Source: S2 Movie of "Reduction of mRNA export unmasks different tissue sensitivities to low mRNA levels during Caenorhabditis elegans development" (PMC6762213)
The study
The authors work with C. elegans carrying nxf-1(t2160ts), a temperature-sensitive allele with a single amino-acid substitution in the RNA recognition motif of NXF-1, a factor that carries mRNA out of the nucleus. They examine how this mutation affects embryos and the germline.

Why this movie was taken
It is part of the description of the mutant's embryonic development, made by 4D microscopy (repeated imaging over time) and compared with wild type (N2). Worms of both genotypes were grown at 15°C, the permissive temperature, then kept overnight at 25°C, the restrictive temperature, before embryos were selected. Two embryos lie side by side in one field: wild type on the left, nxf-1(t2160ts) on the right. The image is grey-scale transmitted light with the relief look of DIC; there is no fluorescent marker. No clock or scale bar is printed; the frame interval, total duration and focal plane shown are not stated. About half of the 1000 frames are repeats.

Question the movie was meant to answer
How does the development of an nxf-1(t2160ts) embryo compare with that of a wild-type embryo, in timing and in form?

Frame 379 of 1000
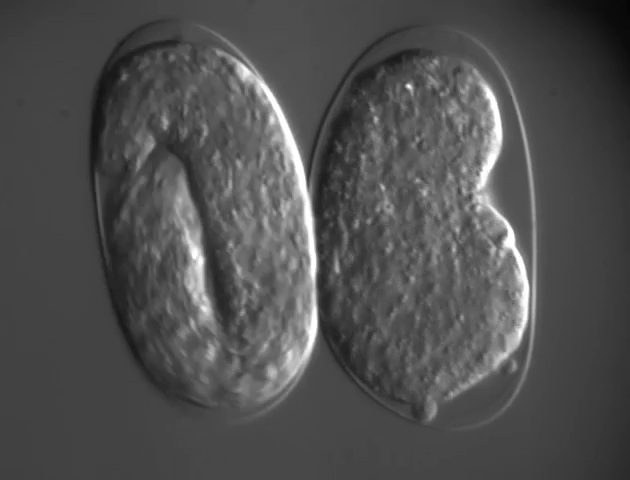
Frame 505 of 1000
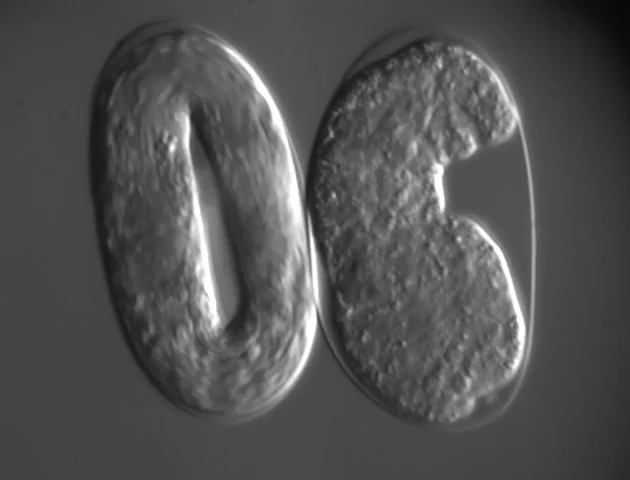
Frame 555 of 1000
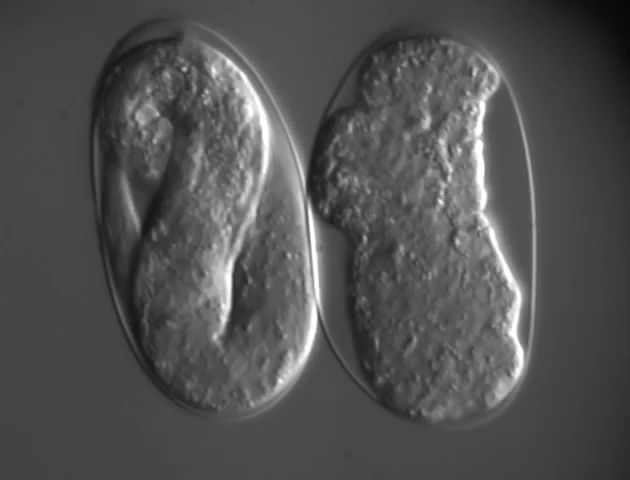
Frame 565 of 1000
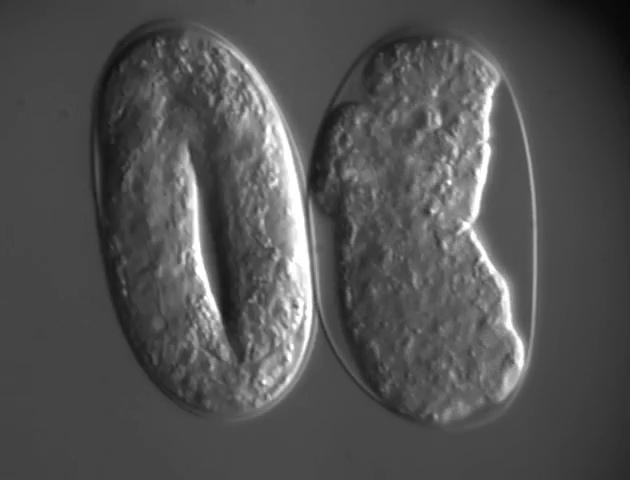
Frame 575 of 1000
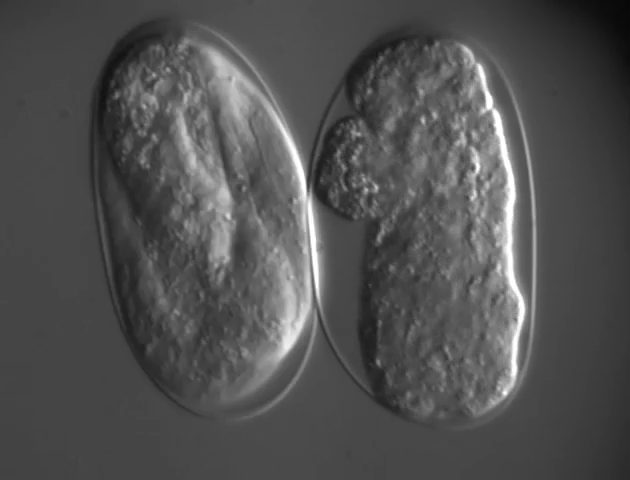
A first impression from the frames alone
Muscle activity begins in the mutant at a much shorter body length than in wild type: movement and elongation are uncoupled. Frames: the wild type bends near 253-261 and starts moving near 333, when its tail already lies along much of the trunk. The mutant bends near 335-343 and first jerks near 549, yet its midline is only about 1.1 egg lengths. It waits far longer between bending and moving, and still starts moving at a shorter length. Knowledge: wild-type movement normally starts partway through elongation, and Pat mutants are paralysed and stop at twofold. Inference: muscle onset may follow a differentiation programme rather than body length, while early epidermal squeezing is the more impaired process. This combination, an embryo that moves but stays short, is not the usual muscle-failure arrest and points to epidermis, junctions or muscle-epidermis attachment.

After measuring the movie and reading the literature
One slow mutant embryo moves while still short
In the one pair of worm embryos filmed, the mRNA-export mutant began jerking much later than its normal neighbour but at only about 1.1 to 1.2 egg lengths instead of about 1.5, and it kept lengthening slowly afterwards; why it did so was not tested.

What cannot be tested comes first. The movie holds one mutant and one wild type, in one focal plane, without a clock or a muscle reporter, and the only other movie stops at early cleavage. The result is therefore 1 of 1 pair, and its cause is untested.

A normal worm embryo bends, is lengthened by its contracting epidermis, and then begins to move as body-wall muscle becomes active; later lengthening needs that muscle. Here the wild type moved from frame 333 (20 of 20 steps above threshold to 371) at a traced 1.46 egg lengths. The mutant made a small movement at 527 and moved repeatedly from 549 (26 of 35 steps, then 25 of 26), at 1.12-1.16. Its motion was uncorrelated with its neighbour's and its shell did not shift. The length gap survives simulated tracing errors, with 4.3% overlap in the least favourable pairing. The observation stands for this pair.

Several measurements limit it. The mutant does not stay short: it grows from 0.83 to 1.16 before moving and reaches about 1.45 by 713, the length at which wild type began. Its muscle is late too: bend-to-move takes about 2.5-3 times as long as in wild type by eye, 1.7-2.3 times by a poor automatic measure, against divisions only about 1.2-1.4 times longer. Published wild types begin beyond 1.7-fold, so my wild-type length may be low. After 841 the mutant's movement is weak (18 of 79 steps).

My explanation, at 60%, is slow development with epidermal elongation held back more than muscle. The paper shows strongly reduced epidermal F-actin, altered AJM-1, HMR-1 and DLG-1 and expressed pharyngeal-muscle and neuronal markers. But F-actin falls in pharynx and intestine as well, HMP-1 and JAC-1 are unchanged, and body-wall muscle was not examined in these embryos in the passages and figures I opened. A muscle or attachment defect on top is as likely as not.

The paper reports the elongation defect and the slowing, not twitch onset against length, in what I read. Its Fig 7B repeats the delay but cannot show movement, and Figs 2 and 4 show mutants at twofold and threefold, so this embryo does not stand for the genotype. Nearest known is pha-1, with delayed and weaker twitching measured against length; short embryos that still contract are known from pak-1; noah-1/2. What remains new is one nxf-1 embryo that moved late in time but early in length.

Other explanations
1. Muscle or muscle-epidermis attachment is also impaired. For: late onset, weak movement after 841 (18 of 79 steps), and pha-1 embryos with delayed, weak twitching. Against: strong movement at 549-669 (51 of 61 steps). About 50% as an added cause (compatible with the main explanation), about 15% as the main one.
2. Uniform slowing with elongation and muscle still coupled: opposed by the length difference at onset, but that rests on one pair and one tracing. About 10%.
3. Length error: out-of-plane body or biased tracing. At 511-547 notch, head and tail are all visible in plane; no 3D test possible. About 10% that it removes the difference.
4. Jostling, focus step or splice: opposed by uncorrelated motion, fixed shell, still background, and more than 180 quiet frames beside a moving WT. About 2%.
5. Passive collapse or rupture rather than muscle: a dorsal bulge grows at about 540-605, which is partly for this; but it flattens by 617 and posture changes keep reversing. About 10%.

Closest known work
Nearest: PMC8551626 (opened, passages): pha-1(e2123) embryos with epidermal elongation failure; twitching measured against body length, with delayed onset and weaker twitching. Same: slow or failed elongation, late muscle. Differs: pha-1 moves less at a given length; this nxf-1 embryo moves at a shorter length than WT. States WT twitching begins beyond 1.7-fold.
PMC5769628 (opened, passages): pak-1; noah-1/2(RNAi) embryos with a severe elongation defect still contracted and rolled; fbn-1; noah-1 twitched weakly. So 'short but moving' is known.
PMC6762213 (source, opened): same allele and movie; elongation defect and slowing; no twitch-against-length.
PMC8495928 (opened, passages): early elongation epidermal, late elongation muscle-dependent. PMC6514414 (opened, passages): muscles active after 1.7-fold. PMC3986101 and PMC4866721 (opened, passages): nothing found on twitch onset.
Left as new: one nxf-1 embryo in which movement was late in time yet early in length.

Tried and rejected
A check failed (library argument) and was redone in a check. Texture segmentation for projected area was dropped: the mask took in the bright halo and fused head and tail at 713, and its radius had no WT comparison, so I no longer cite it. The gap measure cannot date the WT bend (221 at all thresholds) and gives three dates for the mutant. My first report said the length gap was several times the tracing error and used errors from other frames; a check tested the onset frames and shows about 0.04 (8 px) to 0.08 (15 px) jitter, with 4.3% overlap in the least favourable pairing, WT 321 with mutant 511. It also listed 513 as a mutant event; that does not pass threshold. Jostling, focus step, repeated kept frames (0 identical pairs) and early mutant muscle (onset is about 195-216 frames later than WT) were rejected.

